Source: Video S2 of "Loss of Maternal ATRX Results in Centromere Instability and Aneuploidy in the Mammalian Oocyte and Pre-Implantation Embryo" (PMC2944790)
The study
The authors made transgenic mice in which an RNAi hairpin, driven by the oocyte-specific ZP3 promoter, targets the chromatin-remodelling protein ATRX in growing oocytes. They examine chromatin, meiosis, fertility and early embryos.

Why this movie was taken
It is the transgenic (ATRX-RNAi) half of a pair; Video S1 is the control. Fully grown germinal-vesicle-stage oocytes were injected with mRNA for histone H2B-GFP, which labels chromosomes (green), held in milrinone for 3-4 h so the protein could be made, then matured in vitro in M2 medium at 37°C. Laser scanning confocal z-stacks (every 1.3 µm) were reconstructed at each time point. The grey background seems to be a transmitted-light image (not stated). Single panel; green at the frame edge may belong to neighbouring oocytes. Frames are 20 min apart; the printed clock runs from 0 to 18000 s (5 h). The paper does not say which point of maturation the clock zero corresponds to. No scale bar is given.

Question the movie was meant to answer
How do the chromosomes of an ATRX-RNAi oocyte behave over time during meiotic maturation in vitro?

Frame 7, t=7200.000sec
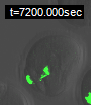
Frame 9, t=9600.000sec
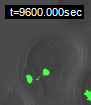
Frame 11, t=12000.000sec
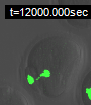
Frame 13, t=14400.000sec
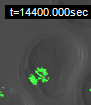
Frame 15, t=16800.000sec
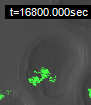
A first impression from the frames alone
Lagging clump, arm tip, stranded specks and late chromatin link all occupy nearly the same site. Seen: the isolated clump at 6000 s, the tip of the stretched arm at 7200 s, the specks at 8400-12000 s, the near edge of the loosened oocyte set at 13200 s and the link at 14400-18000 s all lie at almost the same place by the boundary, while the chromosome sets on both sides move and change shape. The notes treat these as successive events. Inference: a small piece of chromatin may have been pinned at the closing furrow or midbody, with the bulk of the clump drawn off it toward the oocyte and the later link re-forming through the same point. That favours a persistent tether with stretches too thin to render, possibly tangled pericentric DNA. The alternative is that the furrow is a narrow passage that any crossing chromatin must use. The gap at 13200 s means continuity is not shown.

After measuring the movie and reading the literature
Leftover chromosome material lingers where the egg divides
In the one mouse egg filmed with reduced ATRX protein, chromosome material left between the egg and its small sister cell (the polar body) kept to a spot a few micrometres wide for over three hours, probably at a narrow passage between the two cells, but the movie cannot show whether one unbroken DNA thread was pinned there.

First, what could not be tested: depth, faint DNA, the midbody, the DNA sequence involved, and a second transgenic oocyte. Everything below rests on one transgenic oocyte and one control.

When an oocyte gives off its first polar body, paired chromosomes should part cleanly. Here they are still joined at 4800 s; a separate clump lies between them at 6000 s, an arm reaches back at 7200 s, specks remain at 8400-12000 s, and the sets look joined again from 14400 s. In the control the sets separate with nothing between them.

The first reader's point about place is right. After drift correction, the material occupies a box of 3.6 by 3.3 pixels in 11 of 11 frames, a scatter of about 2 µm on my estimated scale. Points thrown at random into the gap between the sets would scatter over twice as far (1.9 pixels observed, 4.3 expected, p = 0.0003). Frames are not independent and I chose tips and edges, so that p value flatters the result. It does count against my earlier view that gap geometry alone explains the place.

Other measurements count against the pinned-tether reading. The sets change shape but their centres barely move (1.4 and 1.6 pixels, against 1.9 for the site), so the site is not a fixed point amid moving neighbours. The shape of the remnant is a poor identity tag: frames 8-11 resemble one another (mean 0.76) more than they resemble other frames (mean 0.55), yet unrelated pairs reach 0.78, and frame 12 is no better than background. Gaps are mostly dark, although the nearly on-or-off rendering would hide a fine thread. The late link could be overlap in projection.

The best account is that unparted chromatin uses and partly stays in one narrow passage between the cells. A single tether held throughout remains possible, at about 25%. That the passage is a midbody, and that ATRX loss or tangled pericentric DNA is the cause, is inference without a label here.

The paper's Figure S3 prints five of these frames, including the linked, stretched and final states, but not the clump, specks or gap. The passages read do not discuss position and place the defects at metaphase II, whereas the linked chromatin at 11 h 20 is already present as the polar body forms. Chromatin bridges trapped in the cleavage plane are well known in other cells. What is left as new is a measured position in one oocyte, and a modest question about timing.

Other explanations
1. One persistent tether pinned throughout 6000-18000 s: about 25%. For: confined position. Against or undecided: patch similarity does not separate one object from several beyond f8-11; dark gaps; site moves 3.3 px between f7 and f8. A narrower claim, that one small remnant stays at 8400-12000 s (4 frames, 60 min, 1 oocyte), about 65%.
2. Position set by gap geometry alone: about 10%. For: still sets and midpoint. Against: random-placement test p = 0.0003, with the caveats above.
3. Late link is overlap in projection of the spreading oocyte set with the polar-body set: about 30% for 14400-18000 s only, compatible with any account of earlier frames. For: link appears as green area rises; 10x objective. Against: 2-3 px neck at the same place in 4 of 4 frames.
4. Drift, repeated or spliced frames: below 3%. Drift corrected; component areas and positions differ in all frames.
5. Tangled pericentric DNA as the cause: not testable here; no label.

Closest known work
Nearest opened: PMC2944790 (source): same oocyte and same linked, stretched and final states in Figure S3; it does not measure position. New here: only the measured co-location in 11 frames of 1 oocyte and the unprinted intermediate frames.
PMC10131833 (opened, passages): states persistent chromatin bridges are trapped in the cleavage plane, and notes worm LEM-3 at the midbody in meiotic cycles; human cells. General kind already known.
PMC8699595 (opened, passages): review of bridges held in the intercellular canal with delayed final cut; dividing cells in general.
PMC4207608 (opened, passages): Topoisomerase II knockdown in fly oocytes leaves heterochromatin unseparated and stretched at prometaphase/metaphase I; similar mechanism idea, fixed tissue.
PMC5820297, PMC3338505, PMC7760350 (abstracts only): midbody nuclease in worm; centromeric ultrafine bridges; polar body tethered by a midbody remnant in ascidians.
Ten searches gave no closer mouse-oocyte case; open-access titles and abstracts only.

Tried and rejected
Gap geometry alone as the explanation: held in my first draft, rejected after random placement. Speck identity through 13200 s: claimed in my first draft from consecutive correlations, withdrawn because f12 is no better than background and unrelated frames reach 0.77. A break in identity at f7-8: also withdrawn, since it disappears when a 2 px shift is allowed. Sub-threshold green in gaps: mostly background, not proof of absence because the display is clipped; the thin arm at f7 reads 47-171, so a rendered thread would be seen. Boundary fit in transmitted light: too loose. First registration script failed on a library argument, replaced in a check. The nearest-chromatin site rule shifts by 1-2 px with threshold. Depth: not available.

